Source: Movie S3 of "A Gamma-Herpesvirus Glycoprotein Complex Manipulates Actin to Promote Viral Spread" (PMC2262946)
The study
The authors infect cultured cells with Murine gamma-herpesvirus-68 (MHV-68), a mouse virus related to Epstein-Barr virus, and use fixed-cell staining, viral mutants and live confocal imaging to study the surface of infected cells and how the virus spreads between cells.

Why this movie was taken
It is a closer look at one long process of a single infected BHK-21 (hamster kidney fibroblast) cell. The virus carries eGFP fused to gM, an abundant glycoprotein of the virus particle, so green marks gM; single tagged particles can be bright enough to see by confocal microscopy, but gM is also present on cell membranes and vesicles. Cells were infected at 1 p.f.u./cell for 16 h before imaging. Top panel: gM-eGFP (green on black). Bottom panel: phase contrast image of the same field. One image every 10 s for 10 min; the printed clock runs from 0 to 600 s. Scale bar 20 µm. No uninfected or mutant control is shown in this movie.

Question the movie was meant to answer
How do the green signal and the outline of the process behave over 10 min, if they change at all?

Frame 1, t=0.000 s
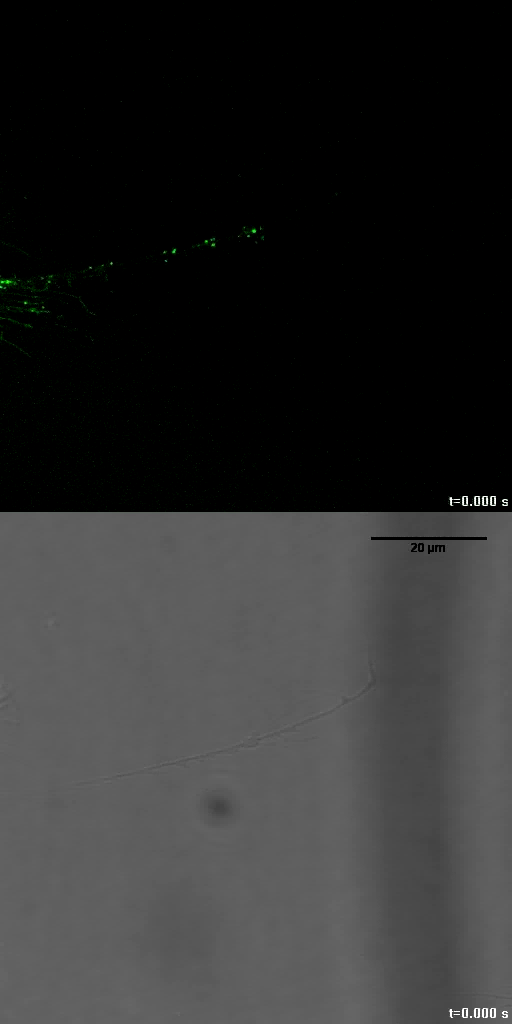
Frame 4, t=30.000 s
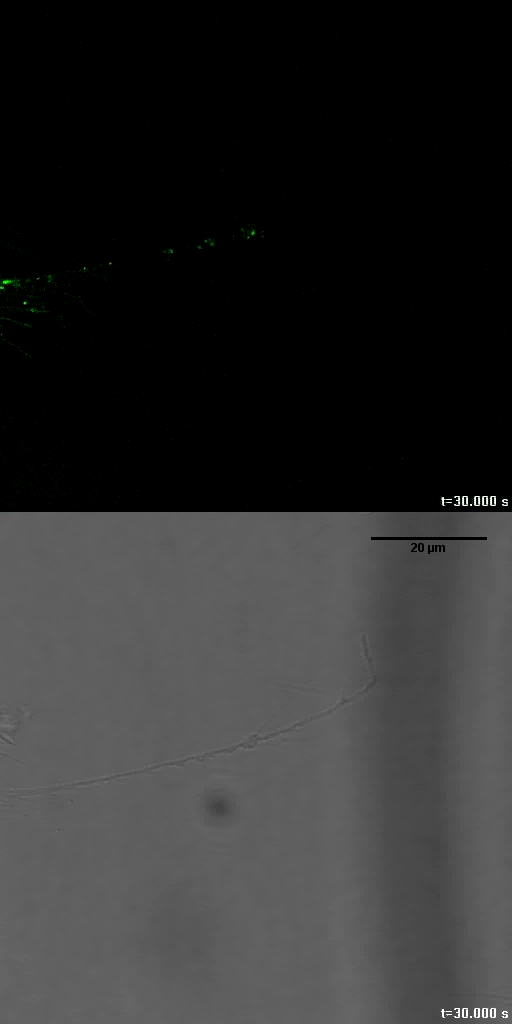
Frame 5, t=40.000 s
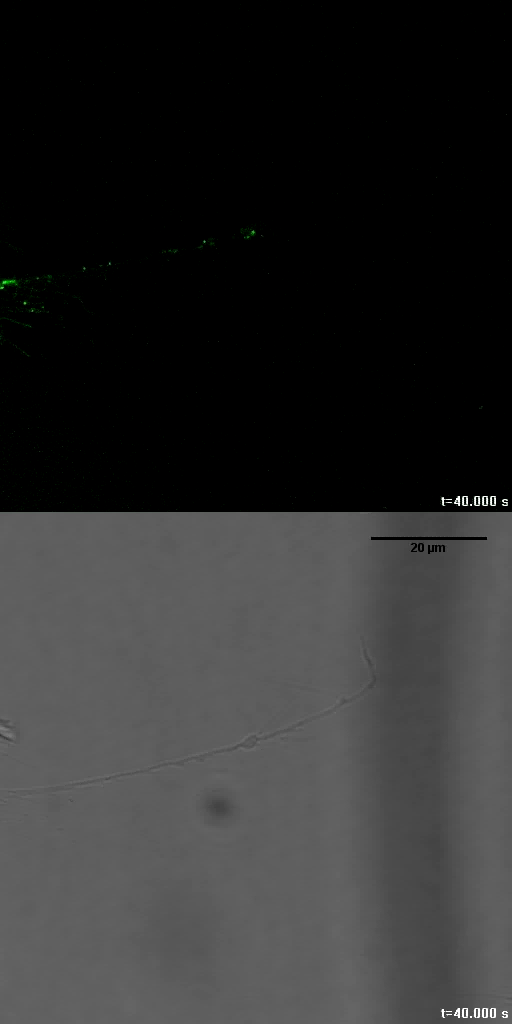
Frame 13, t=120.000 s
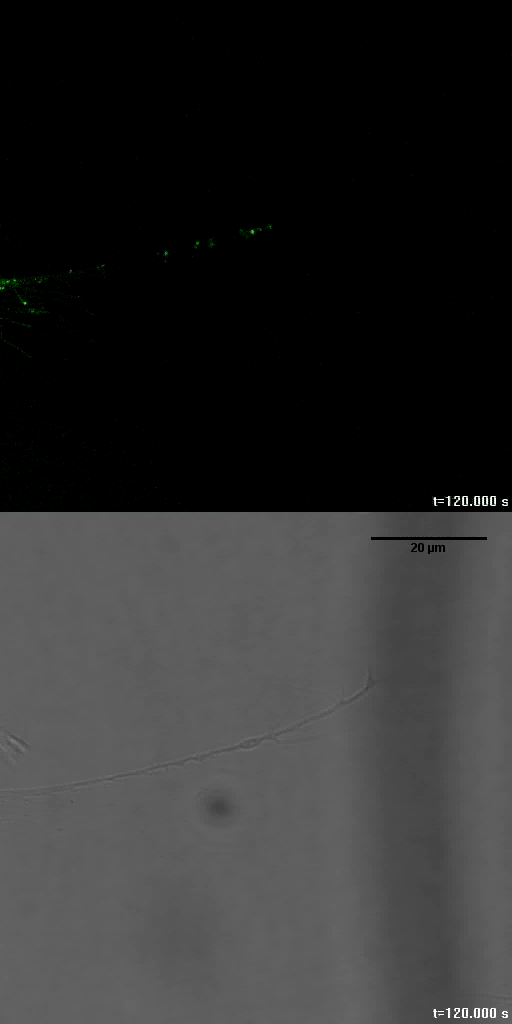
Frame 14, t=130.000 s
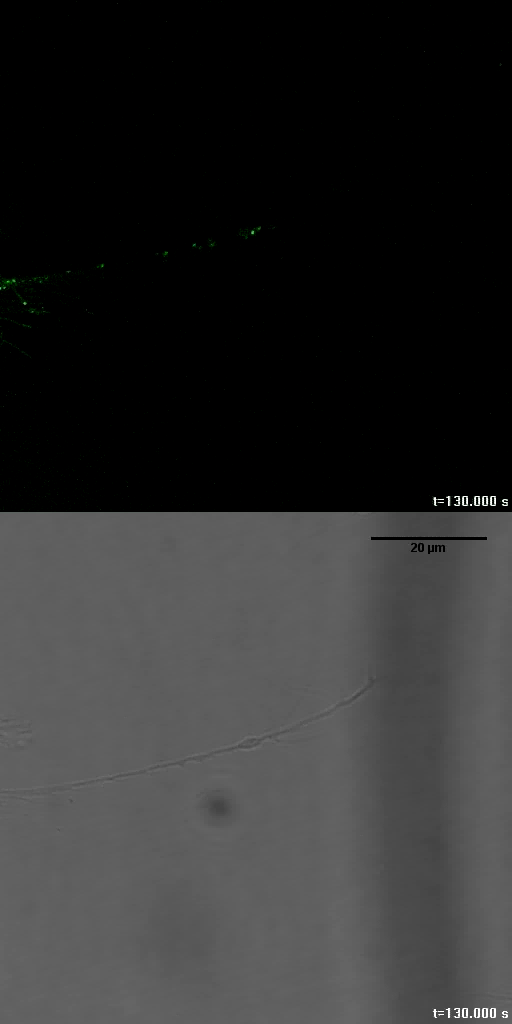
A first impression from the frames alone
GM spots drift toward the producing cell along a shaft whose outer swelling stays still, at unequal speeds. Seen: before about 340 s the swelling and the brightest spot on it hold position. Over the same time the innermost outer group creeps inward, and one near-cell spot moves several micrometres inward in stop-go steps past slower neighbours. Stage drift is unlikely because a bright spot on the filaments beside the cell stays fixed. Known: incoming virus particles can ride protrusions toward the cell on retrograde actin flow at about 2 µm/min [PMC2518865], and the averages here are in or near that range. Inference: newly made virions or gM patches on the producing cell's own surface may be coupled to the same flow. Long processes would then pull gM home as well as display it, and spread would depend on contact or growth winning over that flow. Slow internal vesicle transport would look the same.

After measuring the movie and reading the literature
Viral spots creep homeward along infected-cell arms
On the three measured arms of infected cells, bright viral-protein spots creep mostly back toward the cell that made them, at unequal and sometimes reversing speeds, while fine side hairs stay still; what carries the spots was not tested.

What carries the spots cannot be decided here: no surface label, actin marker, drug or uninfected control accompanies these movies. The movement itself is clear.

Long arms of cells making a gammaherpesvirus are usually pictured as routes outward. On the three arms measured, green spots of the viral envelope protein gM mostly go the other way. Automatic tracking finds 57 of 66 track segments moving toward the base, 2 outward and 7 still. These are fragments of fewer spots, so the firm count is three of three arms, from few cells. Median speeds are 0.3-0.9 µm/min. Hairs beside one arm show no net drift by the same method, and an added drift of 0.30 µm/min is recovered. In Movie S3 a dust ring and a side-filament spot stay put. The published overview confirms which way is home.

The first reader's details largely hold. In Movie S3 one near-cell spot covers six micrometres in bursts of up to 3.1 µm/min, passing slower neighbours. The outer swelling barely moves before 340 s, but then goes inward at 0.31 µm/min, so its stillness is a pause. One spot goes outward about two micrometres before reversing. Movie S4, the same arm later, and two arms in Movie S2 repeat the inward bias.

Virions riding actin flow on the cell's outside remain possible. Papillomavirus does this on target cells at about 2.2 µm/min, but its particles share one speed on a protrusion. Here speeds differ several-fold and short steps are uncorrelated, which excludes synchronous jerks of the whole arm, though not a smooth common drift. Visible vesicles and bulges drift too. The authors place dots outside chiefly on fine fronds, and say virion-laden vesicles seem to travel inside larger, tubulin-filled processes. I favour slow inward movement of membrane and contents plus extra runs by individual vesicles or particles; that is inference.

The paper reports movement in both directions and changing dot distribution, but no speed or net direction. Eight searches found no report of this drift on producing cells. It is a new case of a known kind of motion. A pH-sensitive gM, as made for herpes simplex (abstract), with an actin marker and separate actin, myosin and microtubule inhibition, would separate surface flow, internal transport and retraction.

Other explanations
1) Virions on the outside riding retrograde actin flow, the first reader's inference (about 20% as the main cause). Untested here. FOR: the authors argue dots lie outside (S4 asymmetry, EM, gN staining without permeabilisation); the fastest runs approach published flow speed. AGAINST: median speeds 0.3-0.9 µm/min lie below HPV's 2.2±0.8; HPV particles in directed motion on one protrusion share one speed, these do not; a spot goes outward; phase-visible vesicles drift too. The authors' evidence for outside location concerns mainly fine fronds.
2) Internal vesicles moved by microtubule or other motors (about 20%). FOR: stop-go and reversal; the paper states that virion-laden vesicles appeared to travel within larger tubulin-filled processes, and Figure 5A shows tubulin in larger processes (fixed NIH-3T3 cells). AGAINST: slow for motor runs, and 57 inward against 2 outward is strongly one-sided; short fast runs would be missed at 10 s.
3) Shortening of the whole process alone (about 8%). FOR: S4 and late S3, where vesicle or swelling moves inward. AGAINST: resting swelling before 340 s, unequal speeds.
4) Stage, focus or tracking artefact (about 2%). AGAINST: fixed references, hair control and recovered synthetic drift, and opposite image directions in S2 and S3, both toward the base.

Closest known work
Nearest opened paper: PMC2518865. Incoming HPV-16 on HeLa protrusions moves toward the cell at 2.2±0.8 µm/min, matching actin flow (2.5±0.9), with drug tests. Same: inward particle motion along protrusions. Differs: added virus on target cells, uniform speed on one protrusion, mechanism tested. Left as new: a net inward drift, slower and unequal, of gM spots on 3 processes of producing cells.
PMC2262946 (opened): same movies; two-way motion, no net direction or speed.
PMC3369929 (opened, selected passages): infected dendritic cells hold new HIV at filopodial tips; no inward drift in those passages.
Abstracts or openings only: PMC10002666, HSV-1 gM-pHluorin separates exocytosed from internal particles; PMC8812851, HSV-1 release from growth cones needs actin and myosin V; PMC12849310, in detached Dictyostelium cells cortex flows but surface particles do not.
Eight searches run; none returned net inward drift of gM on MHV-68-producing cells. The search covers open titles and abstracts only.

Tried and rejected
First crops missed the process. A wide-range tracker jumped to the bright swelling spot; its 'group2 left', 'reverser' and 'outer-left' values are discarded. In a check the reverser fit starts off its true line and 'outL' has few early frames; neither mean is used. Fixed-window green centroids are contaminated by spots crossing the window: they gave 0.73, 0.07 and 0.10 µm/min inward before 340 s and -0.74 (outward), 0.30 and 0.13 later; the outward value conflicts with the tracked group and reflects new spots entering. Cross-correlation was inward in the shaft from 12 to 40 µm but too noisy near the cell (IQR spans zero). A single synchronous flow was looked for and not found, with limited power for smooth drift. S5 could not serve as a membrane-marker test. My first submission said nine searches; the count is eight.

